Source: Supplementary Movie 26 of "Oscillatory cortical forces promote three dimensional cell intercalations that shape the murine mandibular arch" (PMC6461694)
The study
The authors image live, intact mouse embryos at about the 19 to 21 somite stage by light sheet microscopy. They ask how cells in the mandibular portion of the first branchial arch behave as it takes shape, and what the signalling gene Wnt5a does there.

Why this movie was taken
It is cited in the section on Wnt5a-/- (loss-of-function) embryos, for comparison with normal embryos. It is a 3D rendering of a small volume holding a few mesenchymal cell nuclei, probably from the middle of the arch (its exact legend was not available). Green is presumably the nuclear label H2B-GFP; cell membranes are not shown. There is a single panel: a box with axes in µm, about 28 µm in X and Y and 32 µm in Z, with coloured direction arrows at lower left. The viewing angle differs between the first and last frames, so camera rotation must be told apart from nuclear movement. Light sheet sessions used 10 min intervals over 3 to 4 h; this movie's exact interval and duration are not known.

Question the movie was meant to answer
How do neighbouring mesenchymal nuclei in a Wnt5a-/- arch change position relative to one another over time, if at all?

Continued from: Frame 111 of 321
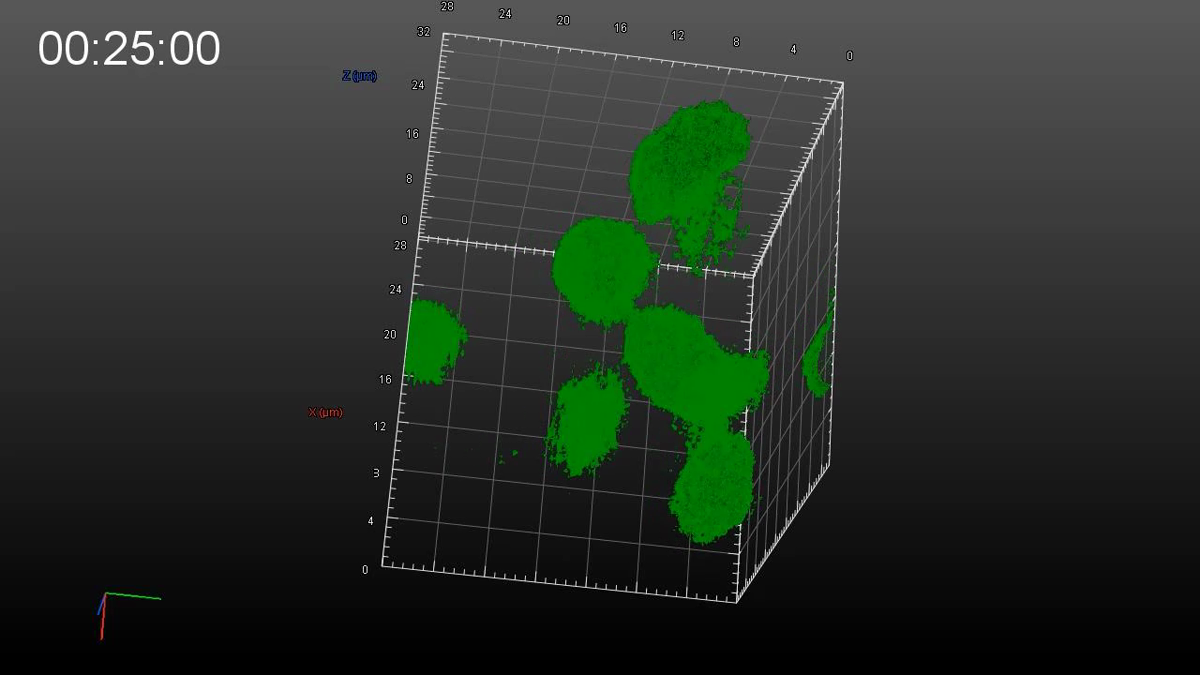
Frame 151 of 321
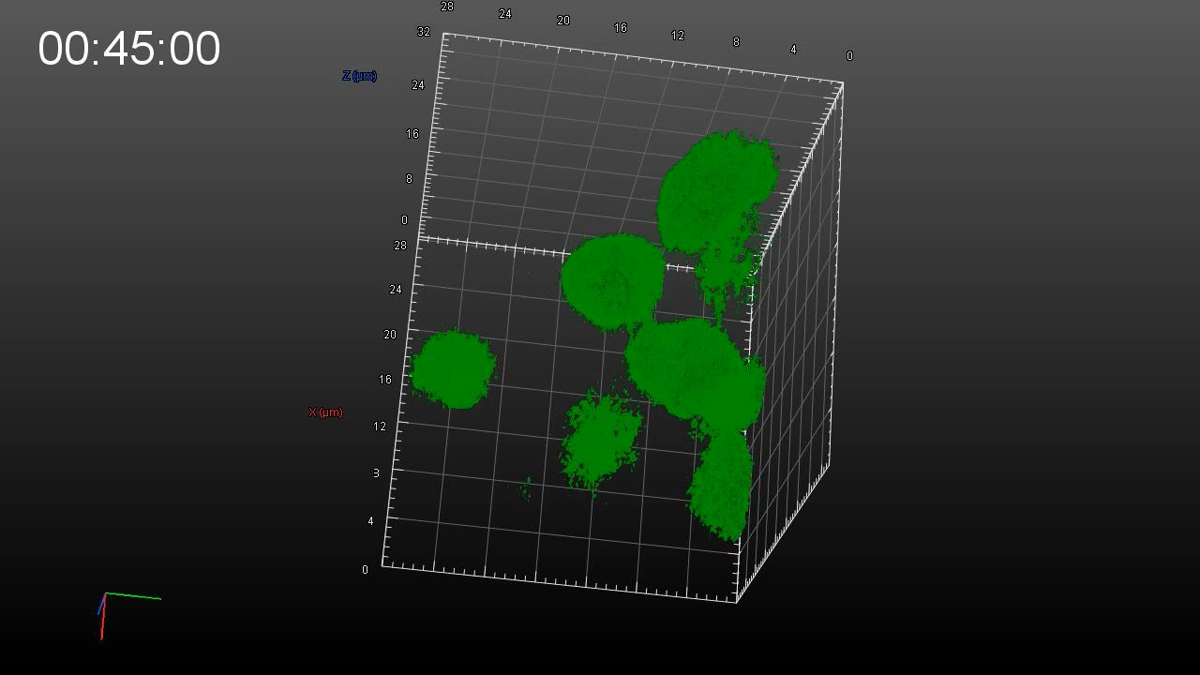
The Wnt5a-/- nuclei keep drifting together toward low Y and toward low X or low Z, still in jumps about 5 minutes apart, and their neighbour relations hold through 45 minutes. The nucleus entering at high Y is now wholly inside the volume, the sliver at low Y has gone, and the low-X nucleus is cut further by that face. These fit passage through a fixed window.

The drift is uneven, however. In view, the entering nucleus advances by nearly 2 µm in each direction but the rounded one by only about 1 µm, so their gap narrows by 1 to 2 µm. The cap also shifts more, swinging slightly around the rounded nucleus in projection. The cap started about 20 µm nearer the high-Z face, so this swing cannot mean two neighbours rolling over each other; it shows layers at different depths drifting at different rates. Tilting of the whole tissue or shear between its layers could both do that. The rounded and central nuclei overlap more at 35 minutes, then less by 45, which has the same limitation.

The rough nucleus turns patchier without the compact, bright fragments expected of apoptosis; signal near threshold is likelier. No cell inserts between others or divides.

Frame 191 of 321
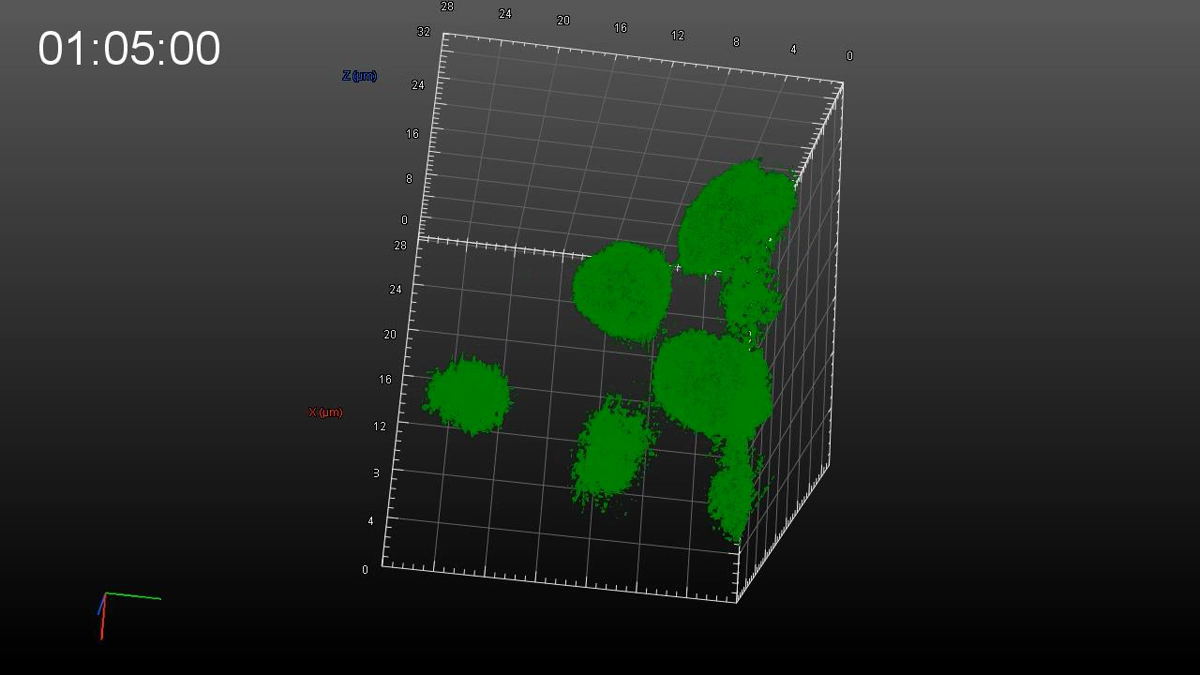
The Wnt5a-/- nuclei keep drifting together, and from 45 to 65 minutes differences in that drift add up without a clear exchange of neighbours. The rounded and rough nuclei each shift about 1 µm toward low Y and as much toward low X in view, while the nucleus that entered at high Y and the cap move nearly 2 µm toward low Y and about 2 µm toward low X, part of which could be movement toward low Z. The cap thus keeps swinging past the rounded nucleus, in the same sense as before, which favours a steady tilt or shear of the tissue over random jostling. The central nucleus slips away from the rounded one and a narrow gap opens in view. Because the opening turn placed the central nucleus, like the cap, much nearer the high-Z face, this too fits depth-dependent drift and need not mean neighbours parting. Its two lobes merge into one outline, probably because the deeper, smaller nucleus behind it is being cut by the low-Y face, not through fusion.

The patchy "tail" I assigned to the cap becomes a compact body moving with it, so it is more likely a separate nucleus, detected more fully as its signal rises or it enters the volume. The rough nucleus also fills in again, which supports fluctuating signal and argues against apoptosis. No nucleus divides or clearly inserts between others.

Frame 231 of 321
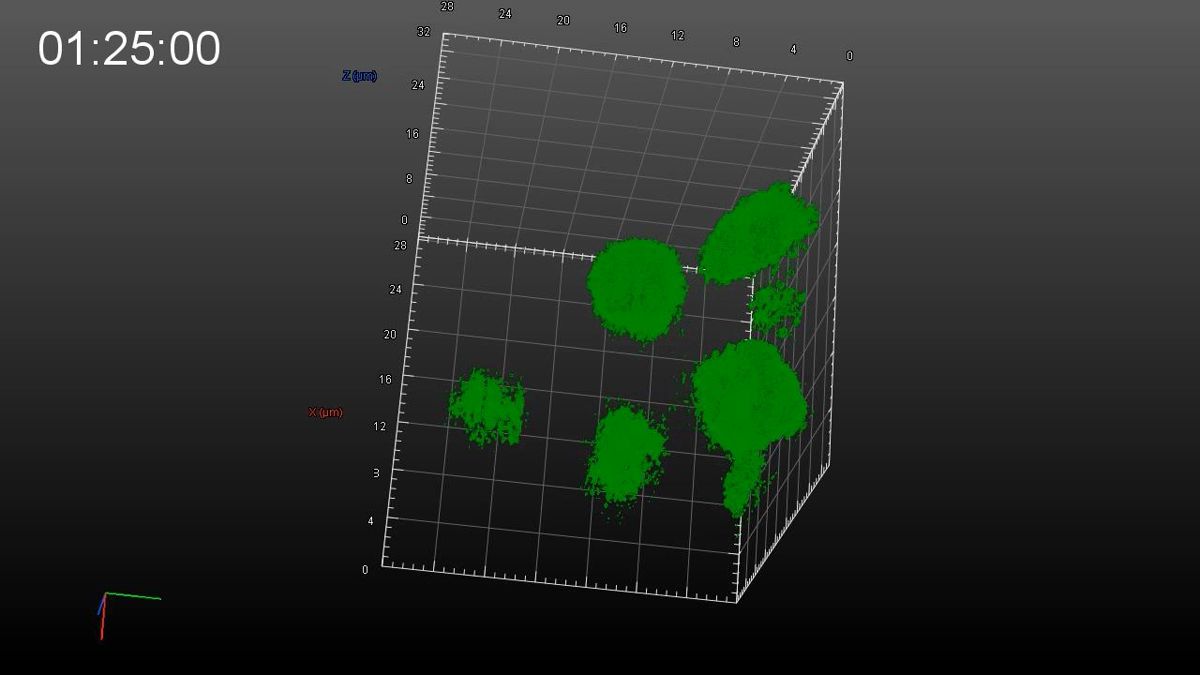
The Wnt5a-/- nuclei still drift at unequal rates between 65 and 85 minutes without exchanging neighbours. The central nucleus moves about 2 to 3 µm toward low Y and about 1 µm toward low X in view, while the rounded and rough nuclei shift only about 1 µm or less toward low Y. The gap in view between the central and rounded nuclei thus widens to roughly 3 µm. It has grown over two intervals in one direction, so it is not jitter, but it is not a space opening between touching cells: the two lay about 20 µm apart in depth at the start. The upper, high-Z layer, with the cap and central nucleus, appears to travel faster toward low Y than the deeper layer holding the rounded nucleus. Whole-tissue tilt, shear between layers or slow cell movement could all do this. The rough nucleus, at an intermediate depth, falls behind the central one as well. No nucleus enters between them in view.

The nucleus from high Y turns patchy, while the small body below the cap breaks up, partly refills and becomes patchy again. That weakens my suggestion that it was entering the volume; faint signal near threshold fits better. The cap narrows, probably through clipping or rotation. None divides.

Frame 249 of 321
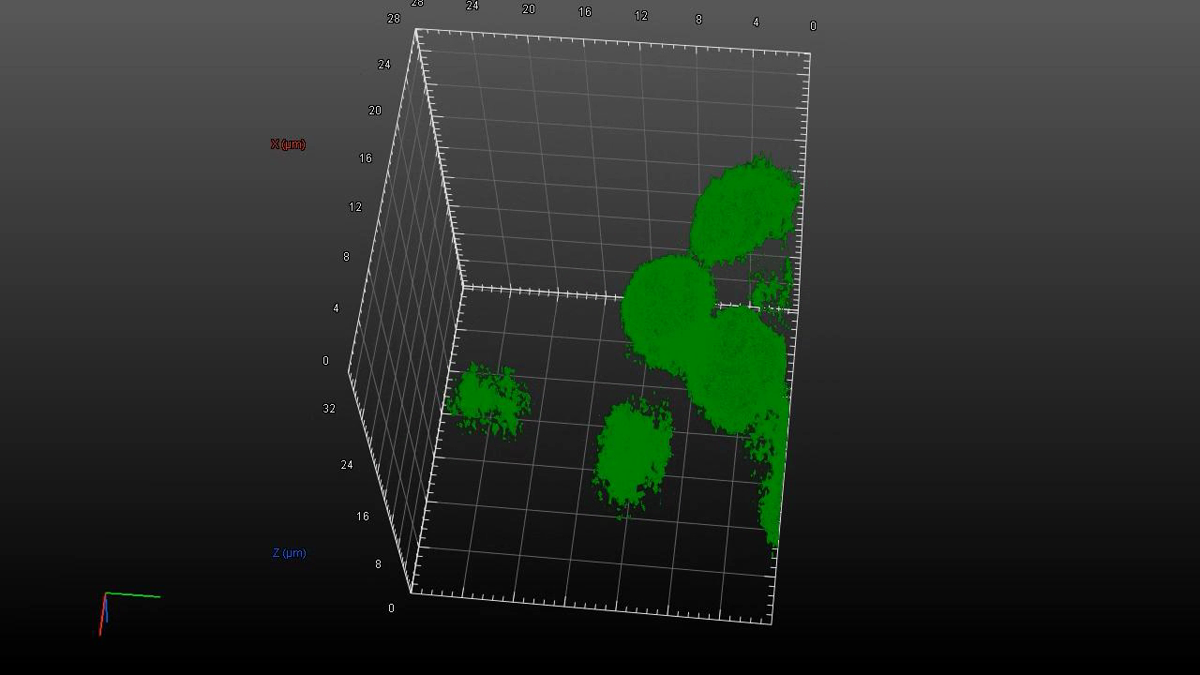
The Wnt5a-/- nuclei take one more step, at 90 minutes, before live motion ends. The central nucleus again outruns the rounded one toward low Y, so the gap in view widens to about 4 µm, and the nucleus from high Y breaks up further. The clock then disappears and the box turns again, so the rest looks like one late time point viewed from new angles, and adds no evidence of rest or migration. The rounded nucleus seems to close on the central one until the two merge, but the overlap grows smoothly with the tilt, as expected for bodies at different depths. It does not reverse the live drift, and overlap in this view does not mean they touch.

The turn also supports clipping. The small low-X nucleus becomes a thin strip lying flush with the low-Y face, and the central nucleus flattens toward that face, so neither shape should be read as cell deformation. The central nucleus shows no second lobe from this angle; its smaller, deeper companion may be part of the strip. The high-Y nucleus and the one beneath the cap stay patchy.

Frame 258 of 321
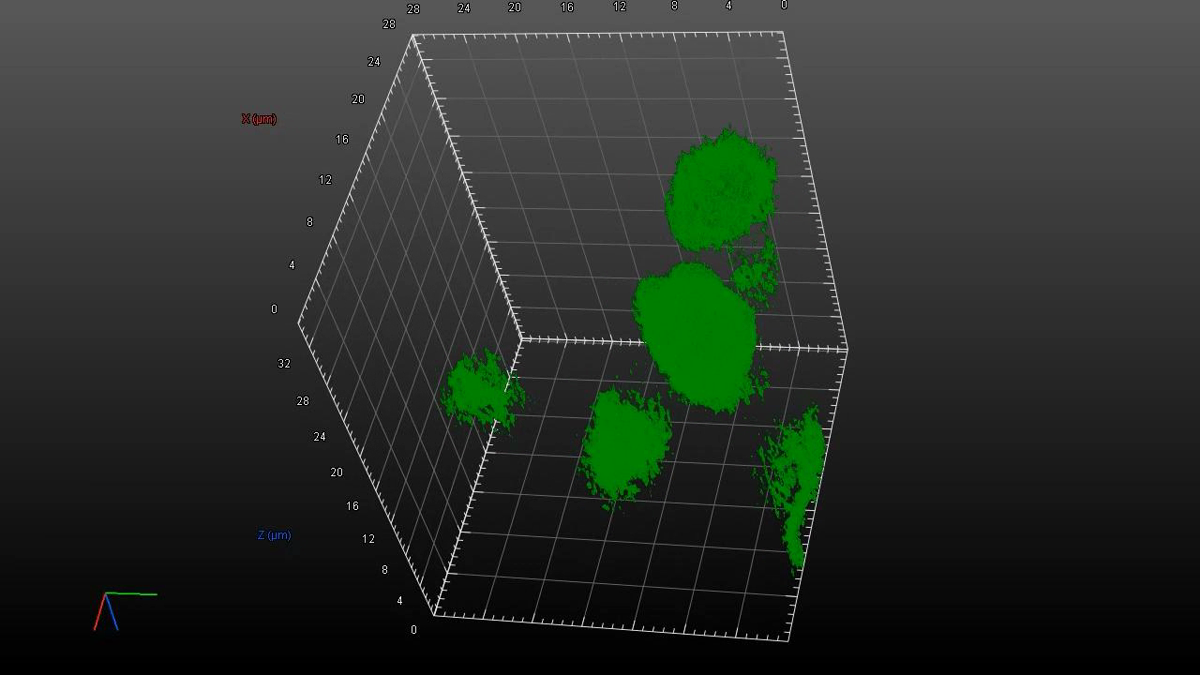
The Wnt5a-/- nuclei show no real movement here. The clock stays absent while the box keeps turning, so this is probably still one late time point, and shifts between nuclei say nothing about motility. The rounded nucleus and central group, side by side with overlapping edges at first, line up until they share almost one outline with a slight shoulder. In a live sequence this could pass for cells piling together, but the smooth change follows the tilt, and the gap seen earlier shows that they are separated in depth.

The cap likewise draws clear of the rounded nucleus, and the clipped low-X nucleus parts from the central group, so their apparent contacts were projections. As the low-Y face turns toward us, that clipped nucleus broadens from a strip into a ragged, incomplete sheet, which supports a thin remnant cut by the boundary rather than a flattened or dying cell. Whether the central group holds one nucleus or two remains hidden.

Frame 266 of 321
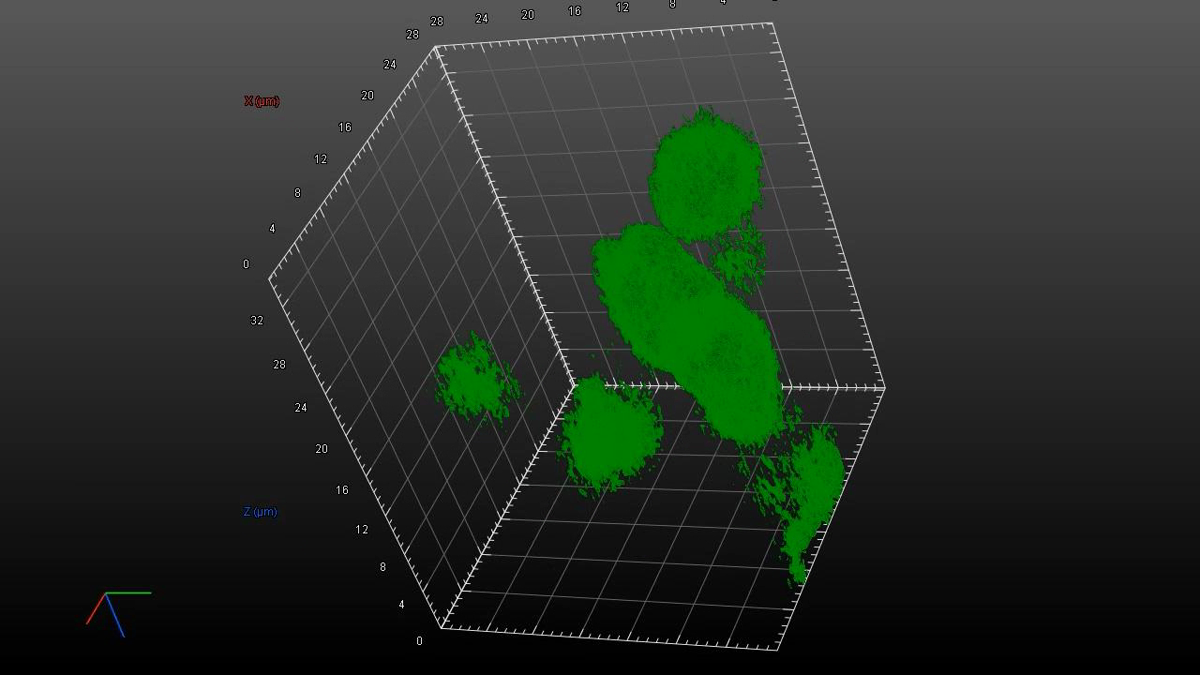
The Wnt5a-/- nuclei still show no movement of their own. The clock remains absent and the box keeps turning, so this is probably the same late time point. The rounded nucleus and central one, which nearly shared one outline, now draw apart in view into two overlapping ovals, with both outlines visible through the overlap. Taken as live, this could pass for a nucleus elongating and dividing, but it follows the tilt and both bodies were distinct beforehand. Their relative shift runs on in the direction it had before they lined up, so they have crossed over: the oval beside the cap, on the high-Y side, is the central nucleus, near the high-Z face, and the other is the rounded nucleus, about 20 µm deeper.

Each oval looks single and smooth, which favours one nucleus in the central body; its deeper companion was probably cut away at the low-Y face. Their similar tilt in this projection is not evidence of cell alignment. The clipped low-X remnant now shows a fuller patch along the low-Y boundary with a ragged inner fringe. The patch is broad enough to hold the remains of two cut nuclei.

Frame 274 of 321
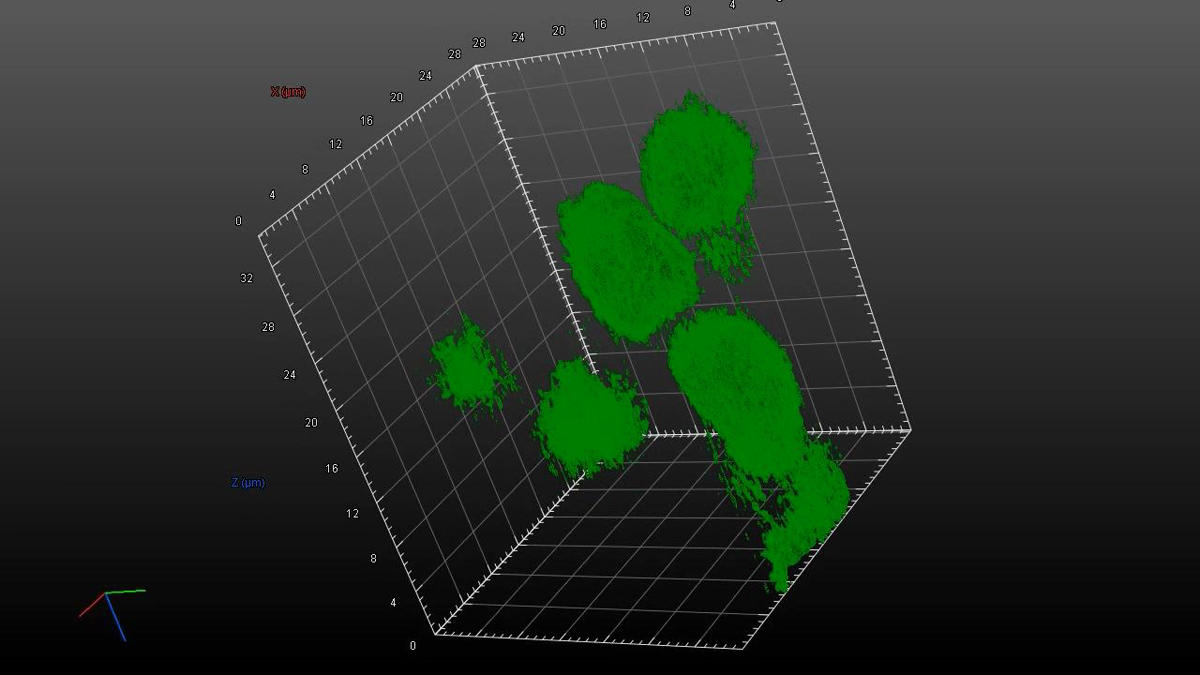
The Wnt5a-/- nuclei still show no movement of their own: the clock stays absent and the box keeps tilting, so this is probably the same late time point. The rounded nucleus and the central one finally separate in view, first to a narrow contact and then with a clear dark gap between smooth, complete outlines. Seen live, this could pass for the end of a division, but it follows the tilt. The gap confirms two separate nuclei. Because this angle looks more across the stack, it reveals the separation in depth that the live view hid: the central nucleus lies close below the cap, near the high-Z face, and the rounded nucleus far beneath it.

The rounded body now shows as one tapered oval, probably lengthened along Z by axial blur, and its tapered end overlaps the clipped low-X remnant. That apparent contact, like the earlier ones, says nothing about whether these cells touch. The central nucleus shows a single smooth outline, so the second lobe seen in the live view was another, deeper nucleus and not part of it.

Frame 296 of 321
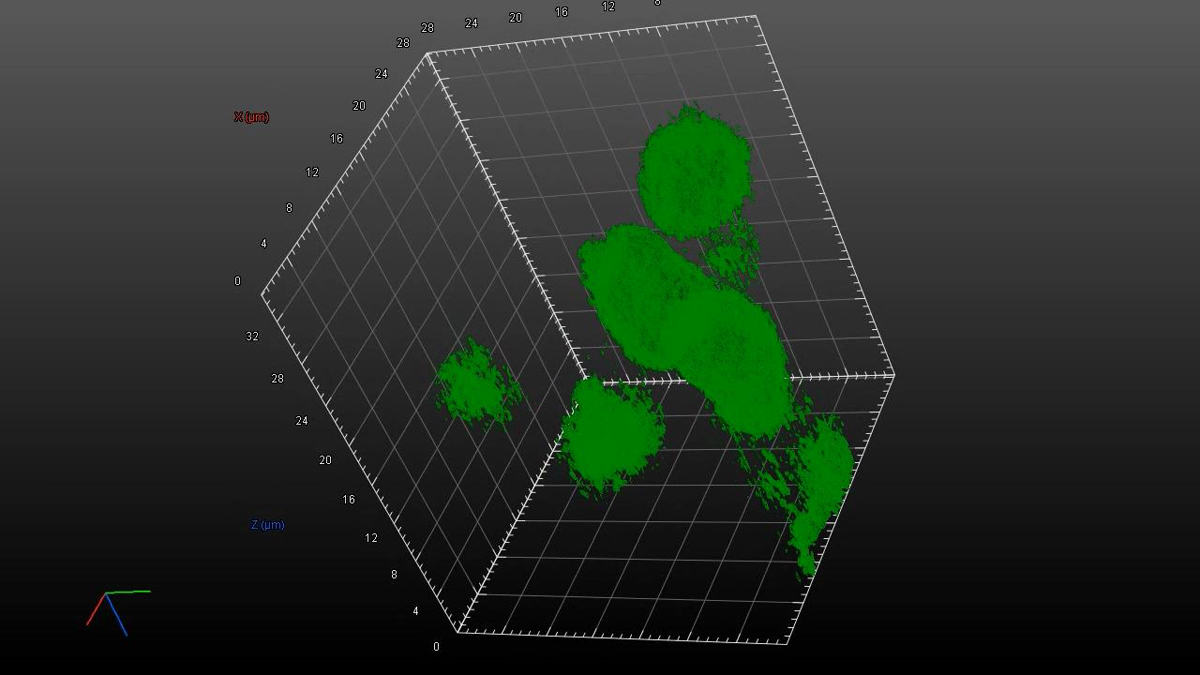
The Wnt5a-/- nuclei still show no movement of their own. The clock stays absent, and the box tilts a little further, then swings back through nearly the previous view and beyond. The nuclei retrace their positions with it, which strengthens the case for a single late time point. The rounded and central nuclei draw further apart, then close up and overlap. The edge of the rounded nucleus shows across the central one, but the rendering is translucent, so this does not rank their depths; the parallax puts the rounded nucleus well behind. In a live sequence this could pass for a cell pushing against its neighbour, but the gap seen moments earlier shows two separate bodies.

The rounded nucleus's far end now stands clear of the clipped low-X remnant and looks blunt and complete. Part of the taper I described was therefore overlap. Neither body shows a second lobe, which again favours one nucleus in each. The remnant thins back to a ragged strip along the low-Y boundary, again fitting cut nuclei rather than a collapsing cell.

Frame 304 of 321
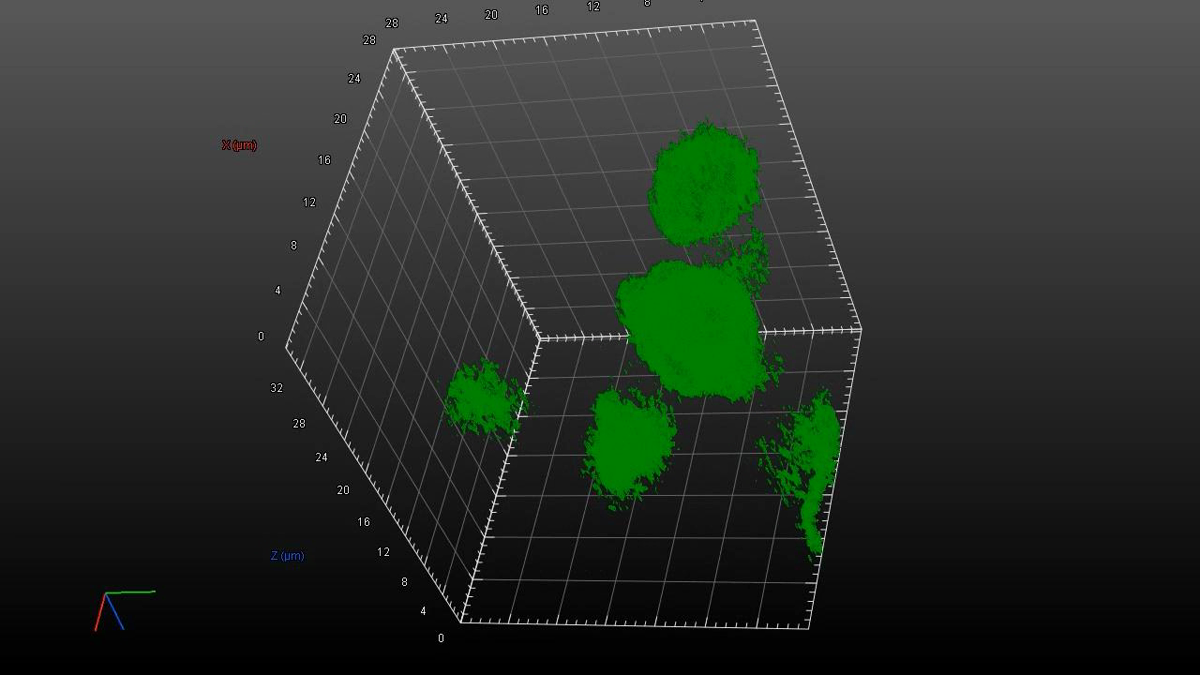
The Wnt5a-/- nuclei still show no movement of their own, because the clock stays absent and their shifts follow the box as it keeps swinging back. The rounded and central nuclei close from two crossing ovals into one broad, slightly notched outline, repeating in reverse the separation seen as the view tilted the other way. Taken as live, this could pass for two cells being pressed together, or for one enlarged nucleus. The open gap seen between them earlier shows instead that they are separate nuclei now lined up along the viewing direction.

The rough nucleus keeps a dark gap from this pair throughout the sweep, so that separation is real in three dimensions. Most of it was already there in the opening turn: its centre lay about 12 µm from the central nucleus then and about 14 µm now, so it fell behind by no more than a couple of micrometres. It also stays a single compact body, again giving no sign of apoptotic fragmentation. Nuclear spacing still cannot show whether the cells touch, since their membranes and protrusions are unlabelled.

